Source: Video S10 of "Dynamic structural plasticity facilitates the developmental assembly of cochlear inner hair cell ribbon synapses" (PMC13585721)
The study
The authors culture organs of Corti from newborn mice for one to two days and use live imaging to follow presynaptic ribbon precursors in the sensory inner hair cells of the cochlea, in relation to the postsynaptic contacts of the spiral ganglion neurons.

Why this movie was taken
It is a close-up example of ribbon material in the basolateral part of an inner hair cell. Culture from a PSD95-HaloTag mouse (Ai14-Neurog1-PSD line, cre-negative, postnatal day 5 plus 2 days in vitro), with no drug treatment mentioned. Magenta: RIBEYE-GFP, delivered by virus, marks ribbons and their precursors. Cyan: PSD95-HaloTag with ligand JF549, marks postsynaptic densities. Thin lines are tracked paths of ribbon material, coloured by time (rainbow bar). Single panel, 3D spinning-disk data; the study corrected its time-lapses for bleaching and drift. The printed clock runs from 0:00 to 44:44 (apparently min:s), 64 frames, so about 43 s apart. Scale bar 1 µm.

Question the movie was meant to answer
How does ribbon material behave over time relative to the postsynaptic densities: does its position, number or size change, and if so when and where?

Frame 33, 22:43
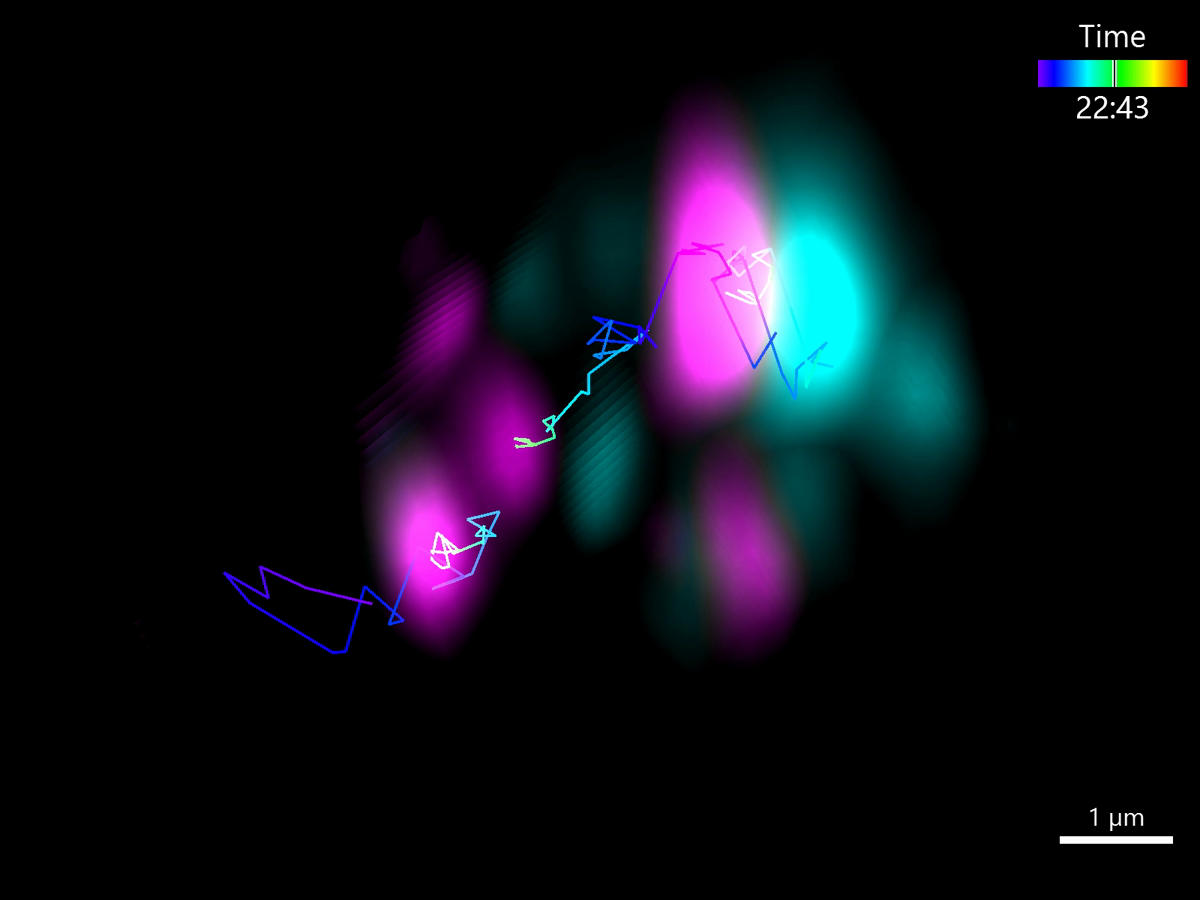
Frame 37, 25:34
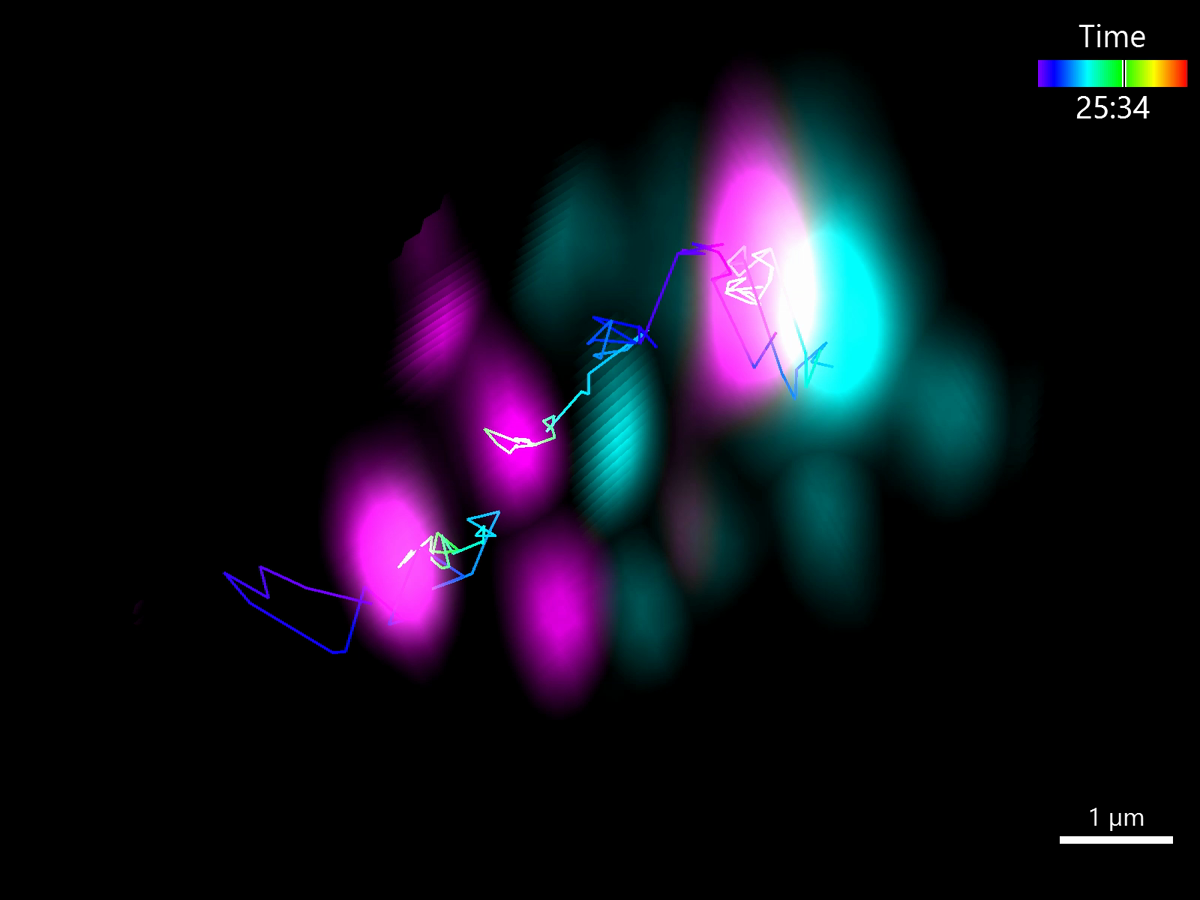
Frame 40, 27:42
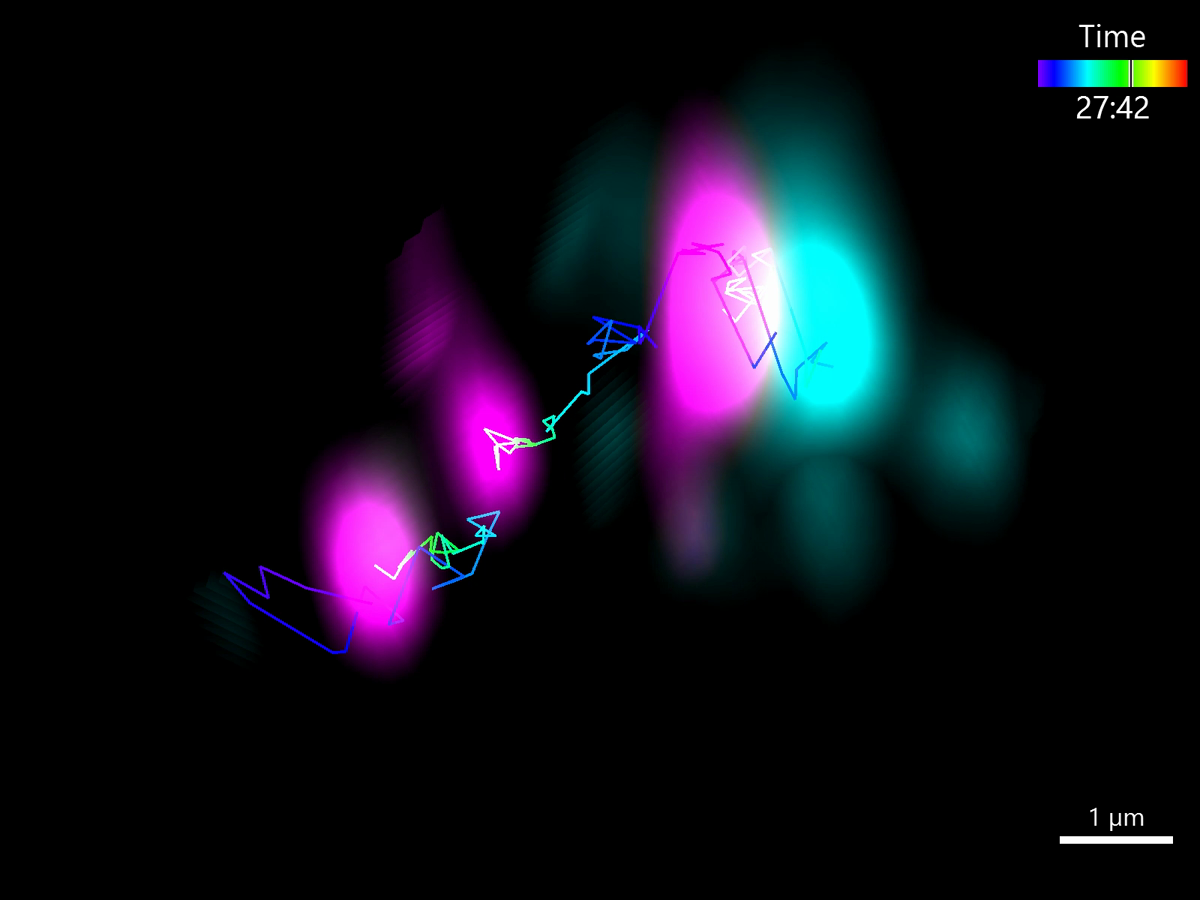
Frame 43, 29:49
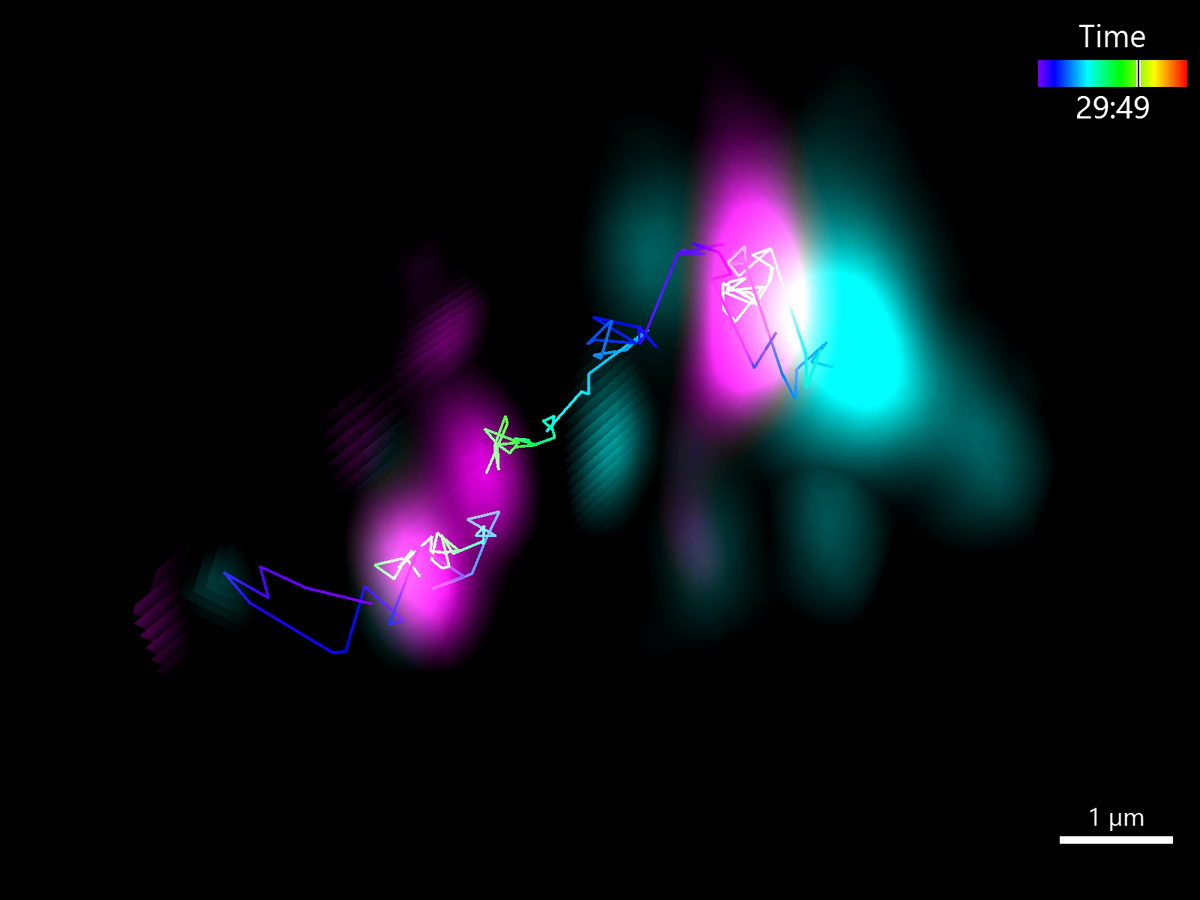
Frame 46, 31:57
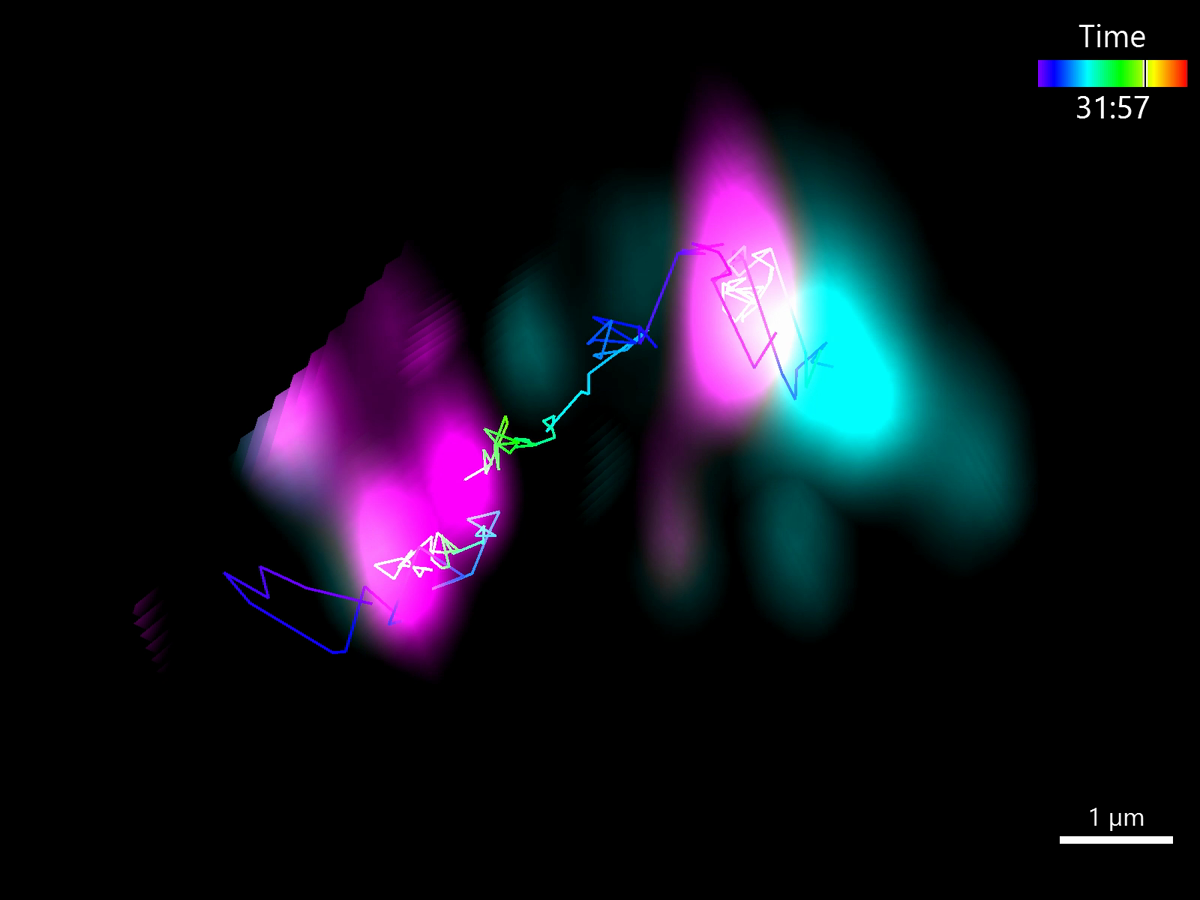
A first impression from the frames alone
The postsynaptic density, more than the ribbon, moves when the main pair separates. Seen: RIBEYE and PSD95 overlap almost concentrically around 17:02 to 21:18, swing apart and back until about 32:00, then from 34:05 lie side by side with no bright overlap, ending about 2 µm apart in projection. Most of the late displacement is on the PSD95 side (about 1.4 µm against 0.5 µm), while the outer precursor stays near its place, so uniform drift is unlikely. Inference: a terminal or its density may slide or retract and leave a ribbon behind, so the neuron would help decide which ribbons are synaptic. Tilt is a serious alternative because the view is a projection and the markers are elongated by blur.

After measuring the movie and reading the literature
Receiving side shifts away from a hair-cell ribbon
In one developing hair-cell contact, the centre of the receiving-side (PSD95) signal shifts about 1.2 micrometres over roughly 25 minutes, while the main ribbon shifts only about 0.45 micrometres, so the pair comes apart mostly on the nerve side, either because the patch moves or because a neighbouring patch takes over.

What cannot be settled comes first. This is one event, in one projection, with saturated signals and no terminal, membrane or active-zone label. Raw 3D distances could not be measured, Fig. 6 could not be opened, and a test of movement against handover between two patches did not favour movement.

The first reader's observation does hold. The main ribbon and the strong PSD95 patch nearly coincide at 17:02 to 21:18 (0.40 µm), fluctuate between 0.65 and 1.07 µm until about 32 minutes, and have no bright overlap from 34:05, ending about 2.0 µm apart. The PSD centre shifts 1.23 µm and the ribbon 0.45 µm. Relative to three dim PSD95 puncta in the same channel the values are 1.31 and 0.41 µm, and the PSD part is larger for all four reference windows tried. One of those puncta was visible in only one of the last eight frames.

Drift is therefore an unlikely main cause, although the second drift correction came from ribbon tracks. Global tilt is unlikely for the same reason. A local depth separation hidden during the overlap cannot be excluded.

How the PSD signal shifts is open. From 22:43 a dim satellite lies to the lower right; a bridge forms over frames 41-51, and one patch remains near the satellite's place. Displayed cyan has no trend while its right-hand share rises to 0.67. Two fixed patches with changing brightness fit better than one moving patch in frames 47-53 and about equally elsewhere. So 'the density moves' is one of two readings with similar support; 'the postsynaptic signal shifts' is what is seen.

Of five other movies opened, one, Video 7, has a similar shift of the brightest PSD, to about 1.9 µm from a stationary ribbon, but another PSD stays at that ribbon. Video 5 has none, in Video 12 the ribbon leaves instead, and Video 3 could not be resolved.

The paper has part of this. Its Fig. 6F legend, probably this synapse, says the engaged precursor 'uncouples from the primary PSD'. Fig. S7 shows a ribbon and PSD moving together. What remains is the measured split, mostly on the PSD side, in one event.

Terminal retraction, and a neuronal role in deciding which ribbons are synaptic, are untested inference. The half-maximum edge gap ends at only 0.2-0.43 µm, within the paper's 500 nm criterion, so the ribbon may still count as engaged. Raw 3D tracks of both patches with a labelled bouton and Bassoon would decide.

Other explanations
(1) Handover between two patches (about 40%). For: two-patch fit; satellite lies near the final site; old-site intensity falls from about 250 to 80-110 while the satellite site rises from under 25 to about 250. Against: amplitudes switch abruptly between frames 41 and 43 in the fit (286/34 to 103/283), whereas the centroid moves gradually. (2) Local tilt or earlier depth separation hidden in projection (about 10%). For: single projection, blur-elongated signals. Against: cyan puncta and outer precursor change place by only 0.14-0.48 µm, so a rotation would have to be local. (3) Drift or ribbon-based registration (about 5%). For: second drift correction came from ribbon tracking. Against: relative to cyan puncta the PSD still moves 1.31 µm and the ribbon 0.41. (4) The ribbon detaches and leaves: the smaller part, 0.41-0.45 µm, similar to the outer precursor's 0.36-0.48 µm; its net movement from frames 1-7 along the axis is -0.11 µm.

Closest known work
Nearest: PMC13585721 (source, opened): uncoupling stated (legend 6F) and coupled ribbon/PSD motion shown (Fig. S7); left as new is only the measured split, PSD side 1.23 µm against ribbon 0.45 µm, in one event. PMC11042220 (opened by keyword): live ribbon precursors; speculates that detached ribbons go to adjacent active zones after pruning; PSD label described in fixed tissue. PMC10998851 (opened by keyword): live ribbons after noise or kainate, movement suggesting unanchoring; postsynaptic GluA2 in the passage read is a fixed-tissue stain. PMC3545844 (opened by keyword): fixed series, ribbons disperse in outer hair cells as type I fibres retract. PMC13664569 (opened by keyword): review of retrograde signalling; nothing on this in the passages read. PMC11488651 (not opened, abstract opening only): after Nrxn3 loss synapses fail to pair.

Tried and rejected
Whole-field or cyan drift: rejected as the main cause, because the PSD shift remains 1.31 µm relative to dim cyan puncta. Sudden splice or jump: the distance rises over about 20 frames. Common jitter: step correlation of ribbon and PSD -0.02 in x, 0.40 in y, so some shared vertical jitter. Net PSD loss: displayed cyan has no trend, but it is saturated and bleach-corrected. Single moving patch as the only model: not upheld, the two-patch model fits as well or better. Link to the ribbon exchange: separation starts near frame 33, after the fragment has left and before it joins the outer precursor at about frames 46-53; cause cannot be tested with one event.

